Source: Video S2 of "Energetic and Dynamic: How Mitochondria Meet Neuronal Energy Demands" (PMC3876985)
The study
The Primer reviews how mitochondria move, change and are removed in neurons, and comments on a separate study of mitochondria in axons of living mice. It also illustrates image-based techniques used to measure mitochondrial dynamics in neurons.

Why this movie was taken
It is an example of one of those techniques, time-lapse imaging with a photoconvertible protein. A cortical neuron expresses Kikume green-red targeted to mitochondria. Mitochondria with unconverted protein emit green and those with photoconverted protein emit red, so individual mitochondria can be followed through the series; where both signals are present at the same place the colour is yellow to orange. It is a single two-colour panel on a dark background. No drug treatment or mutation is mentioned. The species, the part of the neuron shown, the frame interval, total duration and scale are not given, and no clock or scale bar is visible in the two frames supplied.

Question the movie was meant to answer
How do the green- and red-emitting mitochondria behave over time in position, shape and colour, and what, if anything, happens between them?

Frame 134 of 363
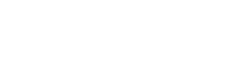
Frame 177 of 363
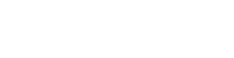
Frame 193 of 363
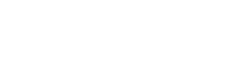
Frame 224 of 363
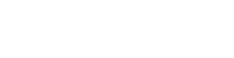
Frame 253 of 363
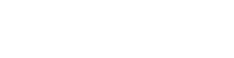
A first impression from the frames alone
Long side-by-side stacking gives no detectable exchange, but mixing begins after the two are drawn out end to end. From 134 to 253 the two mitochondria overlap almost fully several times, yet each exposed end keeps mainly its own form of Kikume (166, 187, 228, 253). They then lie end to end and almost part (259-269). Only afterwards does the traveller's body gain converted signal (280, 290, 300) while its partner shifts the other way. Contact area and contact time therefore do not predict fusion in this pair. Tips may be the fusion-competent sites, pulling may favour fusion, or repeated contact may slowly prime it. Inference from one pair.

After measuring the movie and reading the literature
Mitochondria overlap without mixing, then fuse end to end
In one pair of differently coloured mitochondria in a living nerve cell, 123 frames of partial to near-full overlap left the colours almost unchanged, and clear sharing of contents began only after they had slid apart to lie end to end.

The limits come first. This is one pair and one fusion. Nothing here can test whether the membranes touched during the overlap, whether outer membranes joined earlier, or whether tips or pulling caused fusion.

What is seen is clear. A mobile mitochondrion carrying unconverted, green protein meets a resident carrying converted, red protein. It overlaps it in projection for 123 frames, 65 of them nearly fully, and leaves on the other side. If the matrices had joined for long, the colours would not come apart again. They do. The traveller's red fraction is 0.156 before and 0.155 after, with an interval on the change of -0.016 to +0.010. A separate fit of the red profile gives the traveller's red load as 0.20 before and 0.20 after, then rising to 2.25, so the measure does detect mixing when it occurs.

One measurement leans the other way. The partner's green fraction rose by 0.012, with an interval touching or just above zero, equal to about three frames at the later rate. A trace exchange during overlap is therefore not excluded. Red relative to the partner moved opposite to transfer.

Clear mixing starts between about frames 265 and 273 by the traveller, later by the partner's weaker signal. The peaks are then far apart and the dip between them deepest. It continues with a time constant of about 39 frames to near uniformity. Display scaling is unlikely to explain it: two neighbours are flat and the third only returns to its earlier level.

The best reading is a failed or absent fusion during passing, then fusion at the end-to-end junction. Why it waited is open. Low chance per contact is enough, as the Primer says one in fourteen contacts fuses. Tips may help, but the pair also met end to end at about 127-135 without fusing, so end-to-end meeting led to fusion in one of two cases. Contact area and contact time cannot be judged from one pair, and a slight sideways offset leaves passing at another depth possible.

The biology is mostly known. Figure 1B of the Primer draws fusion end to end, and Figure 2B shows another stage set without the overlap. The nearest opened paper, PMC9725753, sorts fusions into tip-to-middle, 63 of 85, and tip-to-tip. Key papers on contact geometry could not be opened. What is left as new is the measured history of this single pair: a new case of a known kind.

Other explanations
1. Chance waiting time. For: 1 in 14 contacts fuses. Against: no measurement; n=1 cannot test it. About 0.5.
2. Tip geometry is permissive. For: onset when end to end; published fusions were scored as tip-to-middle or tip-to-tip, with Mfn1-marked tips. Against: the first end-to-end meeting failed (1 of 2), and in that paper tip-to-middle was commoner, 63 of 85. About 0.35 as a contributor, not exclusive with 1.
3. The overlap was not membrane contact (different depth or track). For: one plane, diffraction-limited, mean sideways offset between colours 0.25-0.7 px in windows from 137 to 224. Against: the two shift together along the neurite during overlap (kymograph). Untested; about 0.35, not exclusive.
4. Pulling triggers fusion. For: onset near the widest gap. Against: force not measured, one event. About 0.08.
5. Slow priming, or outer membranes joined earlier. Untestable with a matrix label. About 0.12.
6. Trace or very brief exchange during overlap. For: partner green +0.012, CI touching or just above zero. Against: traveller red did not rise; traveller/partner red fell. About 0.1.
7. Display scaling, bleaching or stray conversion. For: red is rescaled in most frames; the right-mid neighbour rose by 0.05 at 269-280. Against: that rise only restores its earlier value, the other two neighbours are flat, and the traveller's change is about ten times larger with an opposite change in its partner. Under 0.03.

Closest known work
Nearest opened: PMC9725753 (opened, passages). U-2 OS cells, fusion events sorted into tip-to-middle (63 of 85) and tip-to-tip with Mfn1 at tips. Same: fusion sites involve tips. Differs: cell line, counts of fusions only in the passages read, no history of a non-fusing overlap.
PMC3876985 (source, opened) and PMC4798454 (opened): one fusion per 14 contacts in cortical neurons. Same system; no contact geometry or time course.
PMC3486901 (opened): tip-to-tip and tip-to-side taken as dominant reactions from network structure; not a single-pair history.
PMC4705540 (opened): fly axons; stationary mitochondria fuse with some passing ones while others pass by.
PMC3981180 (opened): contiguous mitochondria can couple electrically without matrix exchange.
PMC9626967 and PMC3359327 (opened): kiss-and-run background.
Not openable: the ids tried for Liu et al. 2009 (PMC2771091) and Abrisch et al. 2020 (PMC7147107); reference 20 of the source was not found in full. Any may already report contact geometry.
Left as new: only the measured single-pair sequence of prolonged overlap, almost no exchange, then end-to-end fusion.

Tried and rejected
Absolute intensities: rejected, red is rescaled frame by frame. Yellow in the overlap as fusion: rejected, colours separate again. Exposed-end ratios at 156-256: raised by blur from the partner, not used. Template fit within the overlap: too noisy to use alone. My earlier statement of about 120 frames of overlap was narrowed to 65 near-full frames of 123, and independent-frame intervals were replaced by block bootstrap. Strict no exchange: softened because of the small partner green rise. Stray conversion: disfavoured by neighbours. Video S1 as replicate: no suitable pair.

